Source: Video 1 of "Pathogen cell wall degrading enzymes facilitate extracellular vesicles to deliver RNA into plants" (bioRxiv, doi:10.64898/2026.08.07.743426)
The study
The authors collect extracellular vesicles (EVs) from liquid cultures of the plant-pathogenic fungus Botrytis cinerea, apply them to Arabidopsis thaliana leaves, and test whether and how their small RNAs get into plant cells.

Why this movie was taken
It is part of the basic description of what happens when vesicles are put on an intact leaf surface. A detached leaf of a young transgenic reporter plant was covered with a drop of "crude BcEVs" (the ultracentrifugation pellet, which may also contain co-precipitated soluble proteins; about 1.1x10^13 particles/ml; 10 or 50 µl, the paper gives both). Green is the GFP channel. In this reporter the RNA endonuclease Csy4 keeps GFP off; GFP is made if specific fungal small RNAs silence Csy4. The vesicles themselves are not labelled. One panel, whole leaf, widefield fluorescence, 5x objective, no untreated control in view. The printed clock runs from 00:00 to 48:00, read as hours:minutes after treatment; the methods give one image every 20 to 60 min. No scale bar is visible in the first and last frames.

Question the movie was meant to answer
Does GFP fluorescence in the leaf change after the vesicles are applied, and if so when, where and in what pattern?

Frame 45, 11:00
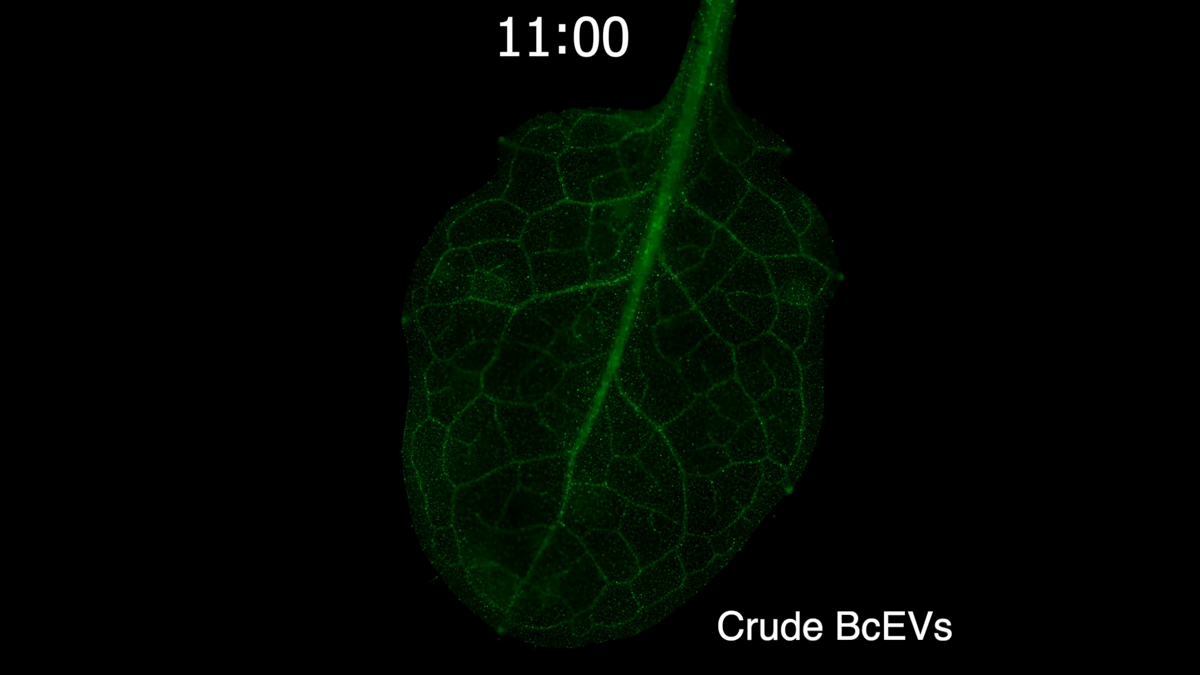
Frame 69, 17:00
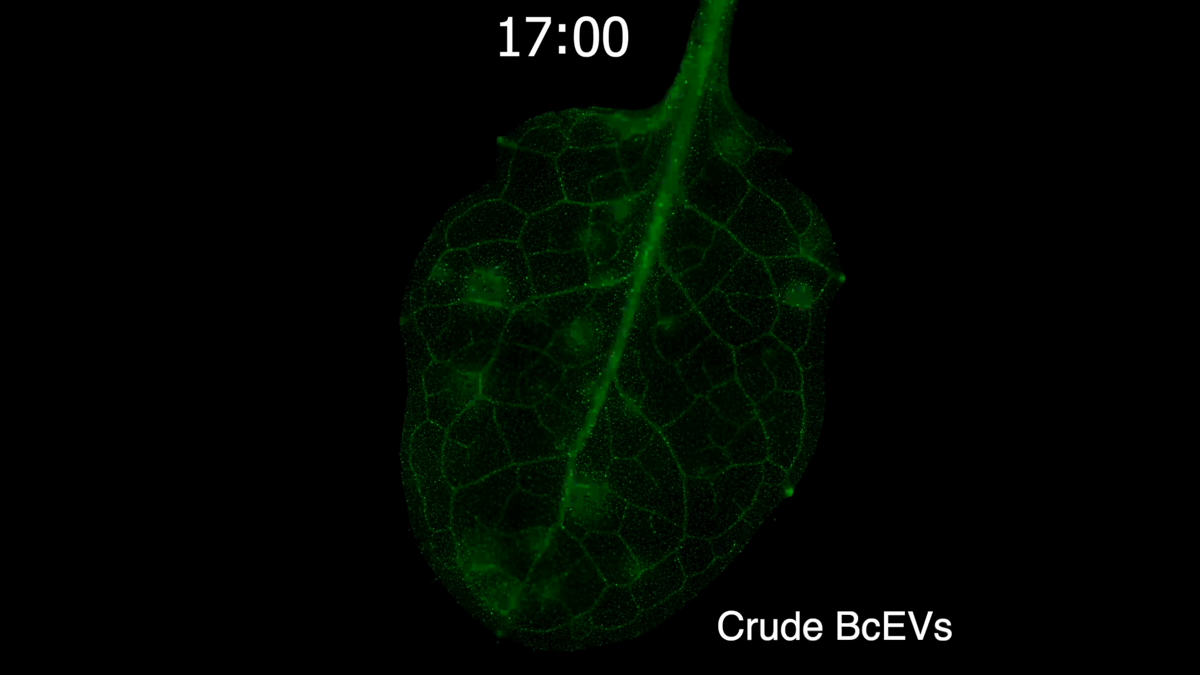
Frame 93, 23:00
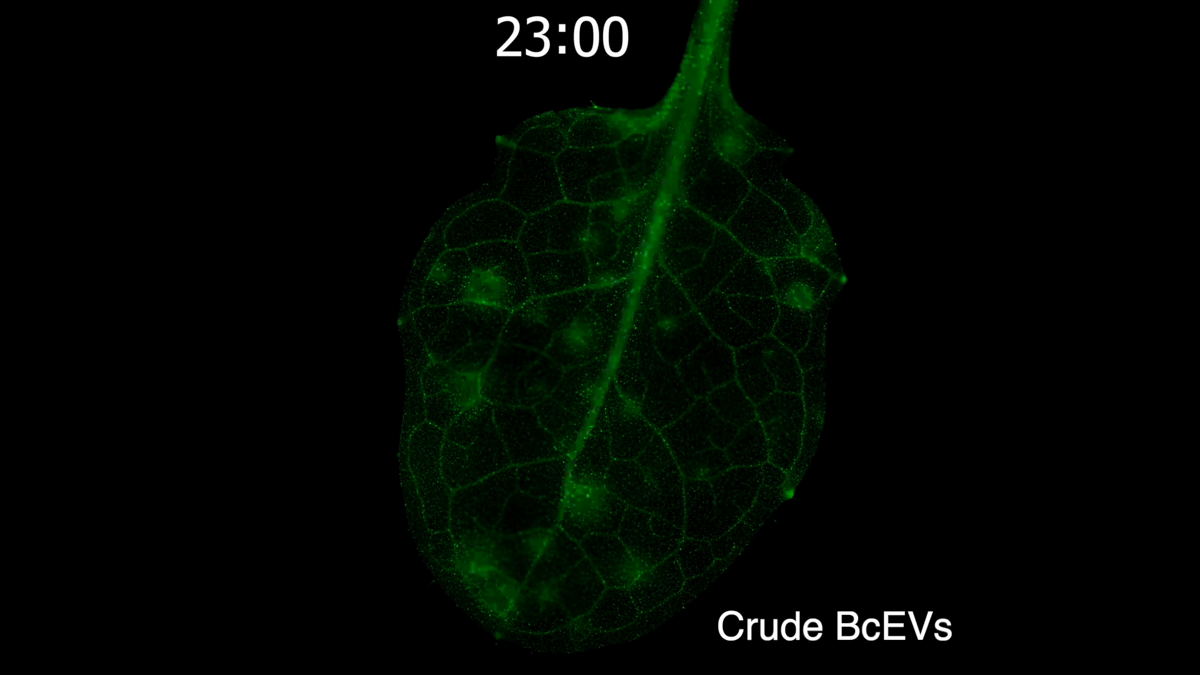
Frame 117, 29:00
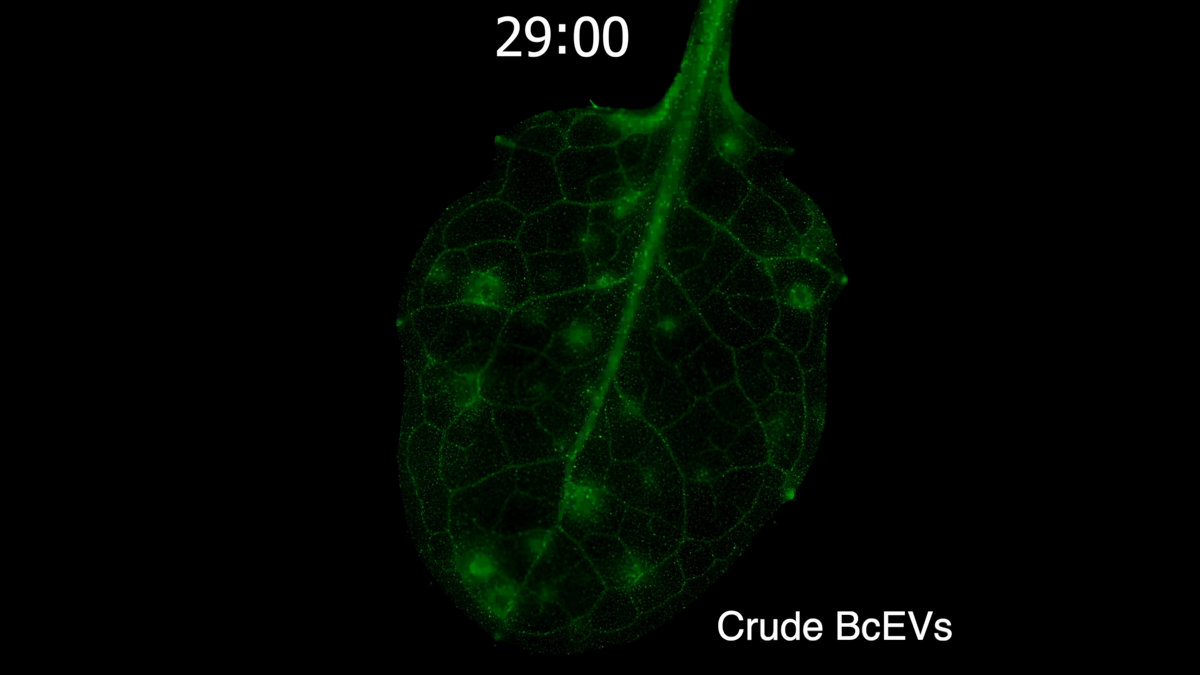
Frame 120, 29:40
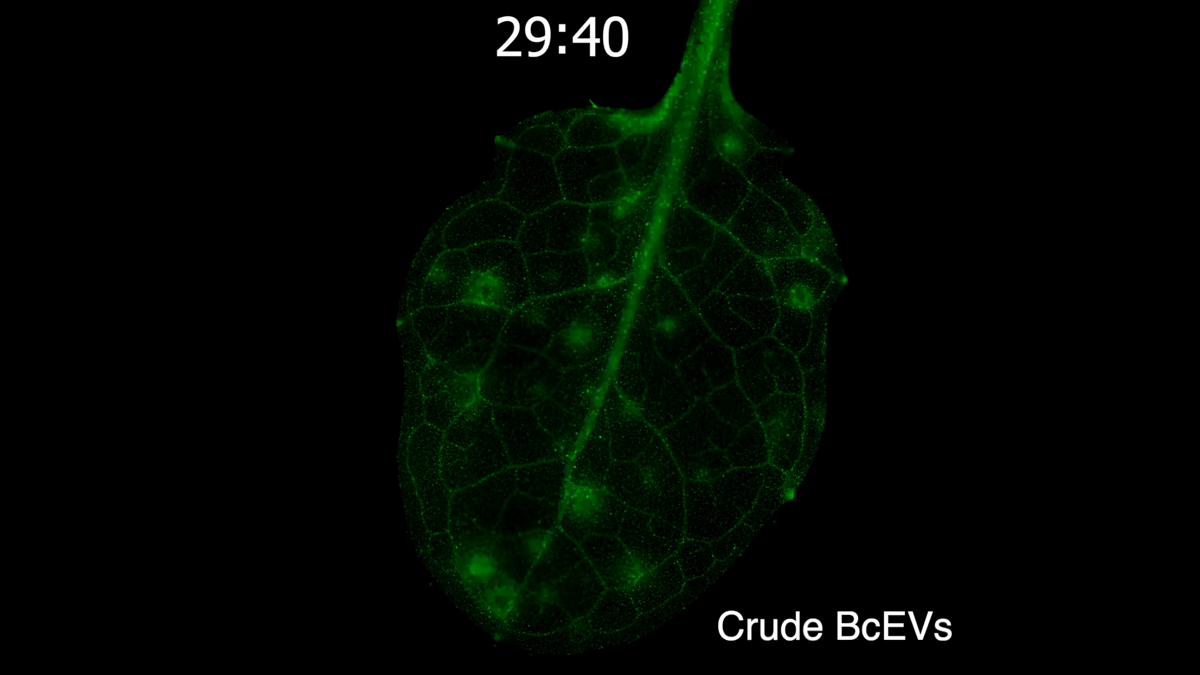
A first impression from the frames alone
An island begins as a cluster of bright puncta, gains a diffuse glow later, and keeps a corona of puncta outside the glow. Seen: at about 10:40 to 13:30 the site is mainly a dense speckle. By 16:10 it has a diffuse body, and from about 24 h puncta extend beyond the body. Established: mature guard cells are largely cut off from neighbours because they lack functional plasmodesmata. Inference: if the puncta are guard cells or epidermal nuclei gaining GFP, guard cells outside the glow would need their own uptake rather than spread from neighbours, with mesophyll responding later. The processing step at 15:30 lies inside the transition and smooths puncta, so the order needs raw data.

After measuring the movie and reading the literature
Speckle-then-glow order rests on a video-processing step
In this one movie the smooth green glow seems to replace dots because the video is suddenly smoothed at 15:30; before that step the glow is already rising gradually over a leaf-wide speckle, and no earlier brightening of the dots can be detected, although a gain below about 1.5- to 2-fold could be missed.

What cannot be tested comes first. There is one leaf, no raw data, no control movie and no stain, so neither the identity of the dots nor the mechanism can be settled. A planted-signal test shows that my dot measure reliably finds a twofold gain (5-6 of 6 islands) but often misses 1.25- to 1.5-fold ones.

The first reader saw an island begin as speckle, gain a diffuse body, then keep a corona, and proposed that guard cells respond before mesophyll. The movie does look like that. But the body appears in one step between frames 62 and 63, as flat, blocky tiles. Fine texture halves in this island and falls below the random range in 3 of 6 islands; three islands are unaffected. Brightness jumps too. I infer compression, but any processing cause has the same consequence.

Before the step, the diffuse floor rises out of the range of 120 random positions in 6 of 6 islands, at about 08:00-09:00 in the claimed one. Dot contrast leaves its range in only 1 of 6, after that island's floor. None of six shows dots first. The authors' 12-hour still of this leaf already has a diffuse patch. Against this reading, the island's dots do brighten at about 13:00-15:00, more than those in the ring or far away, even when chosen early, and all frames carry some encoding change. So the supported claim is narrow: in this movie no dots-first order is detectable, and the visible switch is not biological.

The speckle covers the leaf and many positions persist. Similar dots occur with non-vesicle fraction, heated vesicles and buffer with proteinase K, so a dot alone is not evidence of RNA uptake.

The corona is weak. It exceeds chance at some late frame in 3 of 6 islands, but in one of these it did so before the glow. Absolute rim contrast is flat, while far dots fade. Video 2 shows a rim of dots rising together with the glow, under drift and refocusing. The paper's confocal image shows dots around a GFP-filled trichome base, with dimmer ones in buffer, and the text describes spread from the trichome base. Graded spread could make such a rim without separate uptake.

Guard-cell isolation is established, with exceptions, but no dot here is shown to be a guard cell. The nearest opened paper, PMC10766185, uses the same reporter with live fungus. What remains is a caution: do not interpret texture in this movie after 15:30.

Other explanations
1. Guard cells or nuclei switch on first, then mesophyll (the reader). For: late puncta gain in the island; right island's core contrast outside the null; limited power to exclude a small early gain. Against: 0 of 6 islands show puncta contrast before floor. About 8%. 
2. GFP graded outward from the trichome base, shared by compact structures at the rim. For: Fig 1C confocal, video 2 front, ring puncta kept relative to far ones (ring/far about 1.4 at frames 45-149, from 0.9-1.0 at frames 25-41). Against: absolute rim contrast flat; far loss at frames 41-45 is abrupt and may be encoding. About 35% for the corona; needs no separate uptake. 
3. Puncta are particles from the EV drop. For: speckle strong early, then fades. Against: similar puncta with non-EV fraction and with VIB + proteinase K. About 10%. 
4. Focus or drift. For: about 6 px drift and blur early. Against: a floor rise local to islands. Under 5%.

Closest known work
Nearest opened: PMC10766185 (passages). Same GFP switch-on reporter, whole-leaf time-lapse, GFP rising after 24 hpi with live B. cinerea, none in infected wild type. Differs: live fungus, no vesicle drop; the passages read do not separate puncta from glow. What is left as new after it and the source paper: only the caution about the processing step and a weak, unidentified rim of puncta. 
PMC9917297 (passages opened): mature guard cells usually lack functional plasmodesmata to neighbours, with exceptions; supports the premise only. 
PMC10312686 (not opened, abstract): Botrytis EV small RNAs enter by clathrin-mediated endocytosis. 
PMC8358407 (not opened): leaf epidermis as a symplastic domain.

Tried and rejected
Puncta tracking across 15:30: the step erased island texture. Island mean as a continuous curve: it jumps at frames 63 and 121. The far region alone as control: parts of the leaf are blurred, so 120 random positions were used. My first statement that the step smooths all bright islands: withdrawn, 3 of 6. Late-chosen puncta: biased, so repeated with early-chosen ones, which still brighten late. A flat puncta contrast as proof of no early gain: withdrawn after the planted-signal test. Static boxes in video 2: replaced by aligned ones. Literature searches in checks gave no closer case.

